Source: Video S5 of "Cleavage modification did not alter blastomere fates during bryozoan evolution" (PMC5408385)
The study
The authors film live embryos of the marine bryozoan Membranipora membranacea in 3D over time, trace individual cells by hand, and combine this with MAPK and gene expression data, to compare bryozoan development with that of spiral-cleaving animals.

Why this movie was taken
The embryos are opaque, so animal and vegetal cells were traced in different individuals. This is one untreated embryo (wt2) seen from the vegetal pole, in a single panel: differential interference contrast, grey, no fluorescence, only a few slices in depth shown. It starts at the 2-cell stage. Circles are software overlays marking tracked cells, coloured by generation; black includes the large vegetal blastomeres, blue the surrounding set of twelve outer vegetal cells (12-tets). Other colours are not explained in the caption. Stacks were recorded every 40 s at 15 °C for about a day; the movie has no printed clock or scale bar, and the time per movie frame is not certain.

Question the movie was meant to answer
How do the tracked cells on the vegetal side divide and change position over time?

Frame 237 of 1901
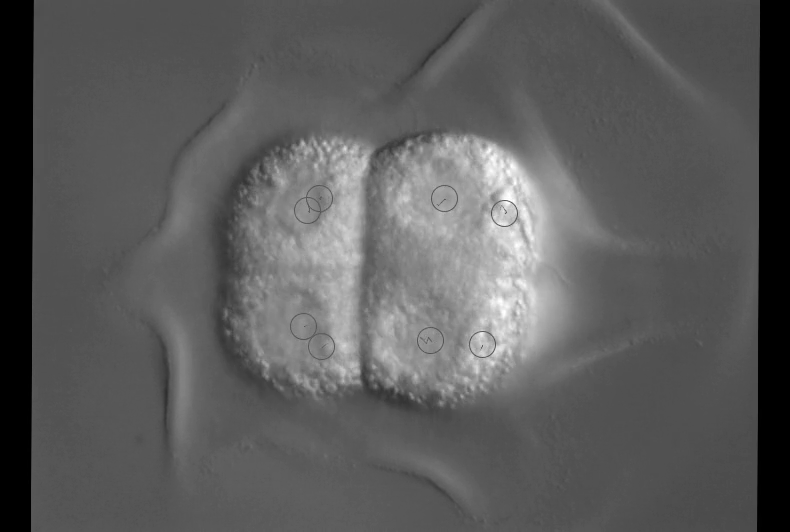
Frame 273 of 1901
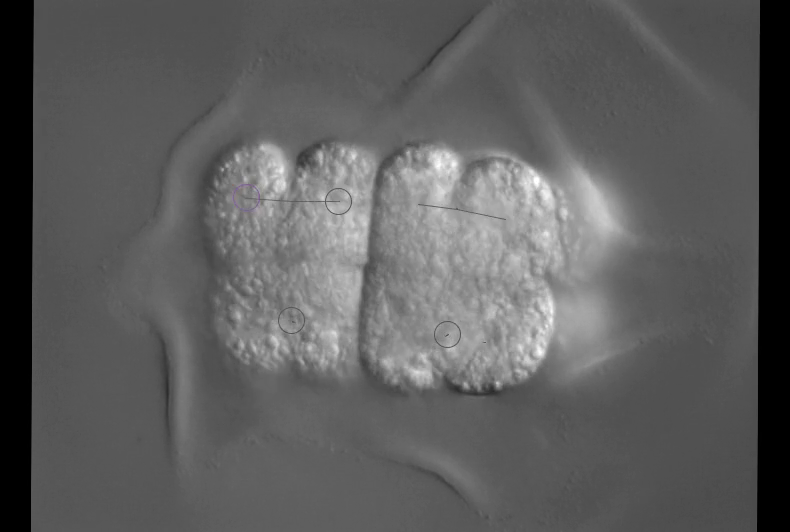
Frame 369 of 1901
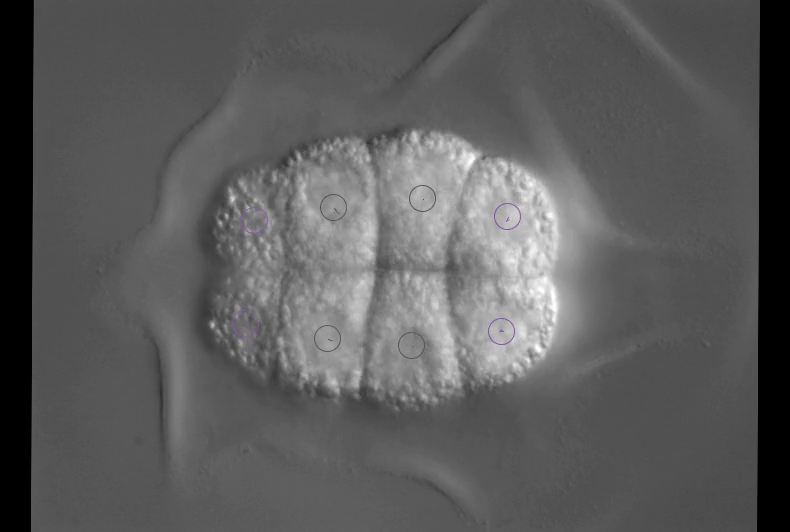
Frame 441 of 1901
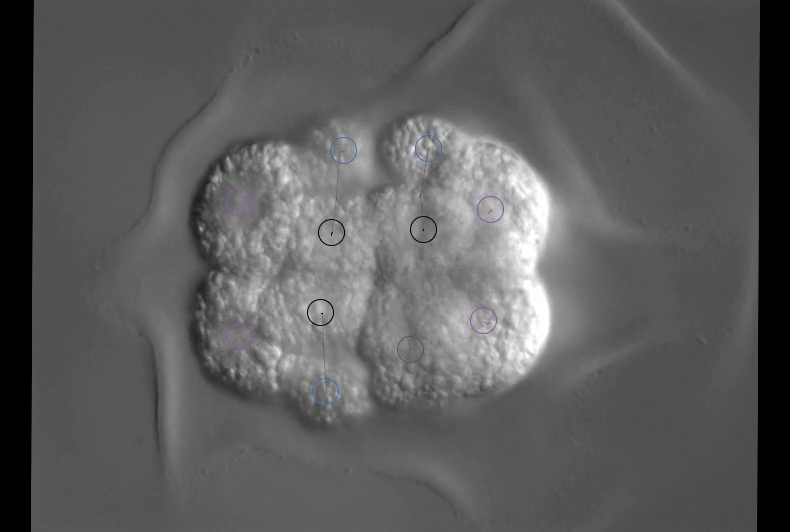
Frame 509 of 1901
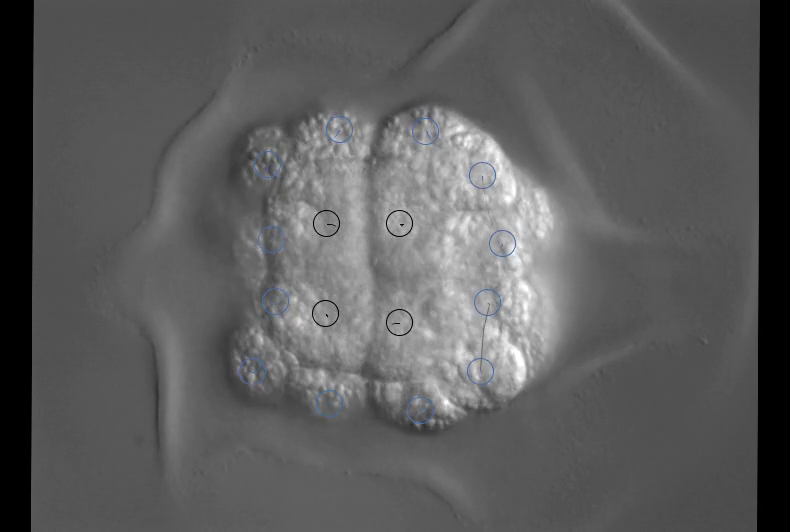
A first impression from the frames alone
The late quadrant already lags slightly one or two cycles before its large delay. Seen: at frame 272 the two lower vegetal cells show only notches while the upper cells are cut more deeply. At 441 the lower-right inner cell is the only inner cell not yet divided. At 509 the lower-right outer pair still carries a sister link while the other outer pairs do not, so it was probably the last of these too. Its large blastomere is then the one that divides hundreds of frames late. Inference: quadrant identity may be biased by fourth or fifth cleavage, with the lag amplified later, rather than being set only at the large-blastomere stage. At third cleavage the lower-right cell was not last (upper-left was), so any bias would appear after that.

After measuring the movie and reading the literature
Future rear quarter divides minutes late early on
In this bryozoan embryo the quarter that will form the rear of the larva divides about two to five minutes after the others at the fifth cleavage, hours before its known long delay; the same inner cell was last in three of four embryos, so the small lag does not dependably mark that quarter and its cause is untested.

In Membranipora, one of four initially similar vegetal cells, 3D, later divides hours after its partners and belongs to the posterior quadrant. The first reader proposed that this quadrant already lags one or two cycles earlier. Testing that needs many embryos scored for order and later identity, or a perturbation; only four embryos exist here, and their result is mixed.

The observation holds, with a correction. The lower-right quadrant is D by the authors' labels. At the vegetal fourth cleavage D is tied with A: at frame 273 both are only notched while B and C are deeply cut. At the inner fifth cleavage D is last: B shows a link at 437, A and C have split at 441, D at 445, and its furrow is missing from the image at 441, so this is not only overlay delay. The outer pair is also last, at 509 against 501-505. The published lineage sizes the lags at 2-3 min for 2D and 2-5 min for 2d, and shows D's animal cell 1d about 7 min late at fourth cleavage, which the reader missed. Third-cleavage order is as stated.

Across the authors' four lineages, D is last at the inner fifth cleavage in 3 of 4 embryos, at the outer fifth in 2 of 4, at the vegetal fourth in 2 of 4 and the animal fourth in 2 of 4. In wt3 C is last, 20 min after A and 9 min after D; Video S3 shows this directly. The paper says 3D is 3.5 h late in all four; I timed it only in wt2. So fifth-cleavage order is not a strict marker of D. A weak tendency survives: 2D and 2d are later than the mean of the others in 4 of 4. With four embryos this cannot be told from chance, and no cause is tested.

A broader pattern, C and D together trailing A and B, holds for means in 4 of 4 and is visible in wt1. Cell by cell it holds in only 2, 2 and 3 of 4 embryos at the three vegetal divisions, and wt2's own furrows at 273 contradict it, with C ahead of A. It is a weak lead.

The paper calls early quartets mostly synchronous and does not discuss these lags, but Figs S1-S3, S5A and 4 plot or show them. Ilyanassa has early asynchrony of opposite sign, with a polar lobe; equal-cleaving Owenia has none apparent until the 32-64-cell transition.

Verdict: real in this embryo, minutes long, already plotted, and not a dependable early sign of D.

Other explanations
1. D alone is weakly biased by the fourth or fifth cleavage and later amplified (the reader's reading, as a tendency). For: 2D last in 3 of 4; D later than the mean of A-C in 4 of 4 at 2Q and 2q; 1d last in wt1 and wt2. Against: wt3 (C last at 1Q, 2Q, 2q; 1d first), wt4 (2c last; 1d not late), tie with A at the vegetal fourth in wt2. About 17%. As a strict rule it is refuted (1 of 4 fails at 2Q, 2 of 4 at 2q).
2. Shared CD-half lag: both granddaughters of one two-cell blastomere cycle slower. For: mean CD minus mean AB is positive in 4 of 4 at 1Q, 2Q and 2q (+0.6 to +12.3 min); wt1 furrows show it. Against: both C and D later than both A and B holds in only 2 of 4 at 1Q, 2 of 4 at 2Q and 3 of 4 at 2q (same readings); wt2 at 1Q is within reading error, and its furrows at 273 show B and C ahead of A and D; in wt4 2C is tied with 2B and ahead of 2A; wt4 animal cells go the other way (-0.3). n = 4 (two-sided sign test 0.125), rows not independent, post hoc. About 12%.
3. Depth or tracking delay. For: lags are a few time points; wt1, wt3 and wt4 vegetal cells are traced from the animal side. Against: in wt2 the furrow itself is absent at 441 and 505. About 6% for wt2; more for sub-2-min differences elsewhere.
4. Mounting or temperature gradient: untested, one orientation per embryo; it would fall under ordinary asynchrony.

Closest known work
Nearest: PMC5408385 (source, opened): same embryos and divisions; reports the large D delays and plots the small early ones, without claiming early D bias. What is left beyond it is only a reading of its plots: the per-embryo count of which quadrant is last.
PMC2676505 (Ilyanassa lineage, opened): quadrant timing differs before D signalling, but CD and 1CD divide ahead, in an unequal cleaver with a polar lobe; 1d1 later divides after its partners. Same: small early asynchrony. Differs: opposite sign at early cleavages, polar lobe.
PMC8111721 (Owenia fusiformis, opened): equal cleaver with no apparent quadrant asymmetry until the 32-64-cell transition, when one 3q cell divides first, quadrant unknown.
PMC10730015 (Ilyanassa organizer, abstract only): 3D potential needs intercellular signals besides lobe inheritance; not about timing lags.

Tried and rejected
An automatic outline and notch-depth measure failed: the mask followed out-of-focus glow and gave notches where none were seen, so it was dropped; furrows were judged by eye with track-split frames. Video S2 is an untracked animal view and cannot score vegetal order. No near-identical consecutive kept frames. Rejected: 'D last at vegetal fourth cleavage' in wt2 (tie with A). Rejected: fifth-cleavage order as a strict identifier of D (fails in wt3, and for outer cells in wt4). Narrowed: CD-half lag, since the strict form fails in wt2 and part of wt3 and wt4. The late 3D division was timed by me only in wt2; for the others I rely on the text. Four searches found no separate report; the last returned mostly irrelevant papers, and coverage is titles and abstracts of open papers.

